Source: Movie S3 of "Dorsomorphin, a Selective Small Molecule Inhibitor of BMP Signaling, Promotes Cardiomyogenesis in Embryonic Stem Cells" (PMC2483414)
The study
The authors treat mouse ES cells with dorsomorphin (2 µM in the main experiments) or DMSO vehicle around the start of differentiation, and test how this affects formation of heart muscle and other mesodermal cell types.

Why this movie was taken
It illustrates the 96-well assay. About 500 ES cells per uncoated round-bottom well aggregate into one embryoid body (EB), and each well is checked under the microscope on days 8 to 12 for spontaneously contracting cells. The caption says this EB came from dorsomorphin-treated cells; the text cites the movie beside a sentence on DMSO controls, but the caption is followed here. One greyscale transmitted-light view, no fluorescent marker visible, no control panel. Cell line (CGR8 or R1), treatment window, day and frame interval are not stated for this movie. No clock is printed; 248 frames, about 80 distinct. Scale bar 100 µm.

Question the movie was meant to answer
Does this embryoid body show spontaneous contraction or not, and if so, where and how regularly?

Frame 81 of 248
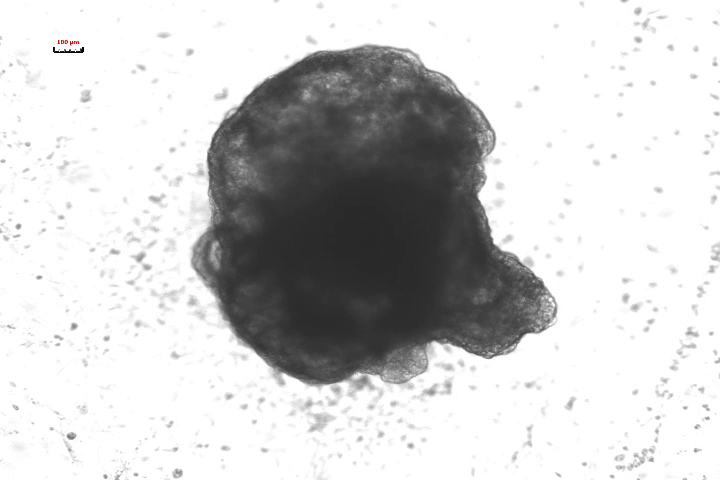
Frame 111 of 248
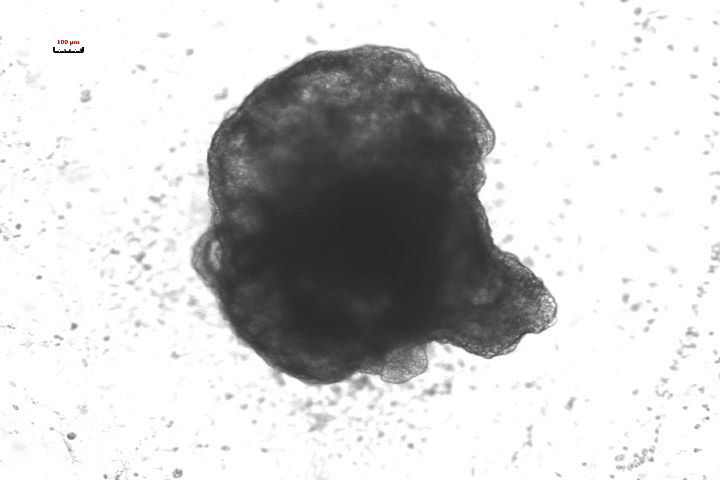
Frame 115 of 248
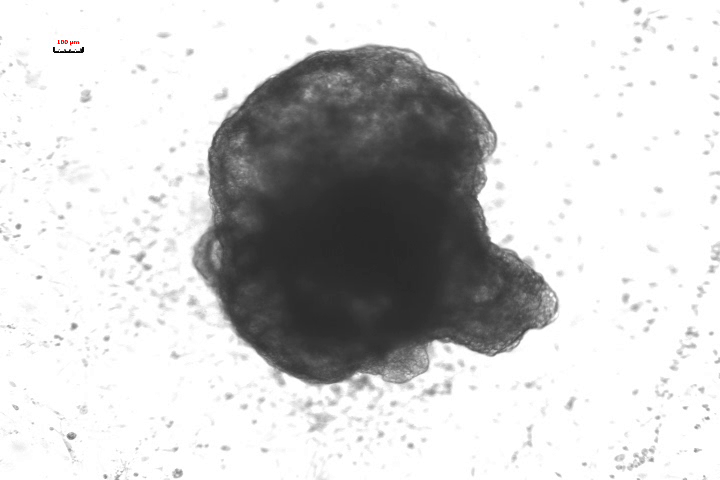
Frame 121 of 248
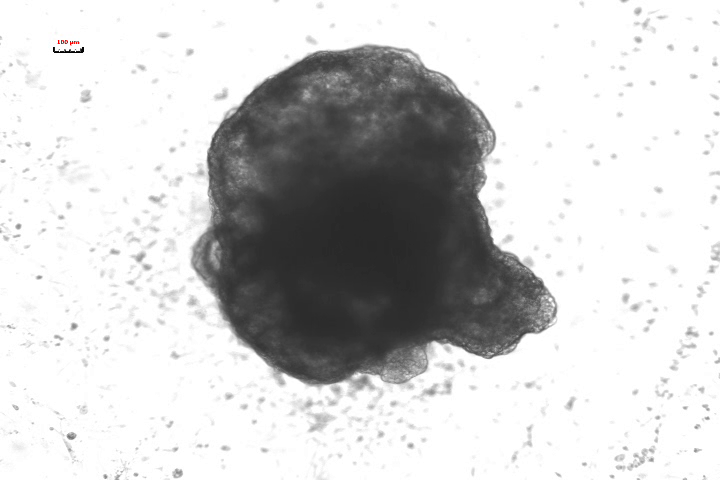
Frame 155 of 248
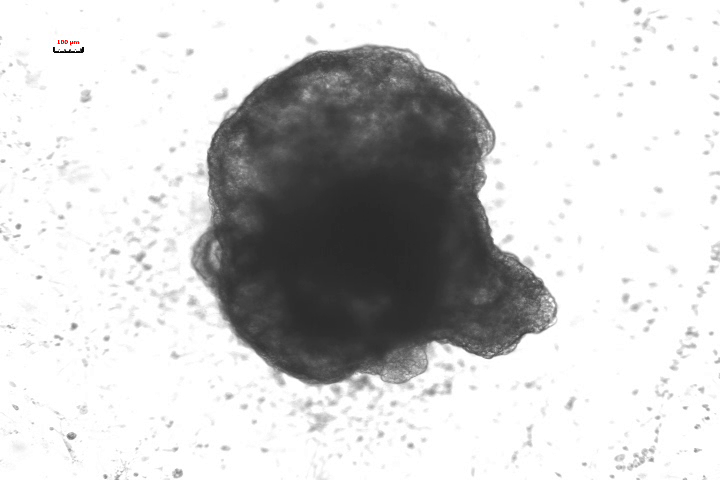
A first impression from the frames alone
The dome side peaks after the lobe base has released, and before it the more distant pouch is already home: possible second contractile region. Seen: at frame 118 the cleft is at rest and the lobe mostly back, yet the bulge has moved a further 3 µm or so outward before retreating by about 8 µm. The same order follows the fifth beat (frames 198-205), and in the sixth (241-248) the bulge still holds about 8 of 9 µm at 245. The far margin and pouch, which lie further from the cleft, return early with the lobe (by about 5 µm at 161 and 3-4 µm at 245). Inference: the notes favour viscous lag, but a passively towed chain should delay distant tissue at least as much as near tissue, and here the nearer dome is later than the far pouch. A second muscle region in the dome side, excited after the lobe base, would explain both. Passive causes remain possible if the dome is softer or thicker, or if the whole body tilts and rocks back. Images come only about every three frames, so the cleft could have let go just before frame 118.

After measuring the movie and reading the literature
Dome of beating embryoid body returns late
In six of six beats of one stem-cell embryoid body, the dome of the main mass returns to rest later than the lobe and the far pouch, which a simple passive lag can describe, although the clip cannot show which tissue is muscle.

What is not tested comes first: no calcium or muscle marker exists for this embryoid body, its dark core cannot be tracked and the upstroke falls between images. So the movie shows the order of motion, not which tissue is excited. Everything below concerns six beats of one body.

The body beats by pulling its side lobe up to 19 µm and its cleft margin about 11 µm, while the dome swings by up to about 1 degree. In six of six beats the dome comes home late: at the second image the bulge keeps 40-78% of its largest displacement, the lobe tip 4-24%, and the far pouch -2 to 30%. A second tracker agrees.

The stronger claim, that the dome peaks after the lobe base releases, is not established. The bulge grows between the two images in three beats and falls in three, and its largest excursion, 11.8 µm at frame 158, comes with the lobe at 92% and the cleft at 88%.

Does the dome contain a second contracting region? As a whole it shows no net shortening in twelve of twelve displaced images, though an added 0.5% was recovered by the same measurement. Shortening concentrates at the dome-cleft junction, 8.9-10.7% at the first image in six of six beats. A passive first-order lag describes all regions (misfit 37.8); a delayed copy of the pull does worse (135.4), as does a free-shaped second pulse with four more parameters (61.4), although that fit may not have reached its best.

Several measurements go the other way. The right dome, beside the cleft, shortens slightly in twelve of twelve images, so the dome is not a perfect block; this is larger early than late, which does not suggest a later contraction. The junction still holds 1.8-4.0% at the second image in six of six beats, and the bulge-cleft distance is shorter at 118 than at 115. Late recoil predicts this, but so would a strip of muscle that relaxes late. The second-pulse model is also within a few percent of the data.

I infer passive lag at about 70%. That the near dome trails the far pouch does not refute it, because the pouch may be pulled directly through the core.

The paper scores beating as yes or no (Fig 2; Methods) and no figure reports regional timing. The nearest work opened, PMC8633008, tracks beating mouse embryoid bodies without regional lag in the passages read. What is left as new is a modest mechanical description.

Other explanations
1) Second, later-excited muscle in the dome: ~10%. For: late return 6/6; a free second pulse describes the motion within a few percent. Against: no net dome shortening in 12/12 images although 0.5% added shortening was recovered; the slight right-dome shortening is larger early than late in 6/6 beats, the opposite of a later contraction; fit no better than passive lag with 4 more parameters. A patch in the dark core or along the line of sight is not excluded.
2) Later or slow-relaxing muscle strip in the junction: ~15%. For: residual junction shortening 6/6 and the bulge-cleft change. Against: a dome recoiling late against a released cleft predicts the same; the junction's peak shortening is early in 6/6.
3) Whole-body tilt or rocking as the main cause: ~4%. Against: bottom margin and lower pouch move at most about 0.1 px; left and bottom are home at 161 while the dome is out. Tilt of the dome alone is not excluded.
4) Artefact: ~1%. Against: two trackers, low rest noise, small background change.

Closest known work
Nearest opened: PMC8633008 (passages): beating mouse embryoid bodies, video-tracked with 12 markers for rate, force and velocity. Same: marker tracking of beating mouse embryoid bodies. Differs: plated; no regional lag in the passages read. Left as new: the lag order lobe/pouch before dome in one free body, a description only.
PMC10643565 (passages): optical flow and contraction-relaxation timing in 3D human iPSC cardiomyocyte clusters; no late-returning towed region in the passages read.
PMC6224482 (search opening only, not opened): motion tracking in optical mapping of beating hearts.
Five searches (17, 18, 19, 24, 25) found no report of this lag; absence from these searches is weak evidence.

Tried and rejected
Dome peak after release: rises in 3 of 6 beats, falls in 3 of 6, so not established. Net dome shortening: none in 12 of 12 images, with a recovered added-strain control. No-lag motion: misfit 1190; delayed copy 135.4; free second pulse 61.4; passive lag 37.8. Leave-one-beat-out prediction was not run. Core strain unusable. Clock folding not used: sampling is too coarse and playback rate unknown, so beat phases were fitted and lags are in samples. S2 lags rough.

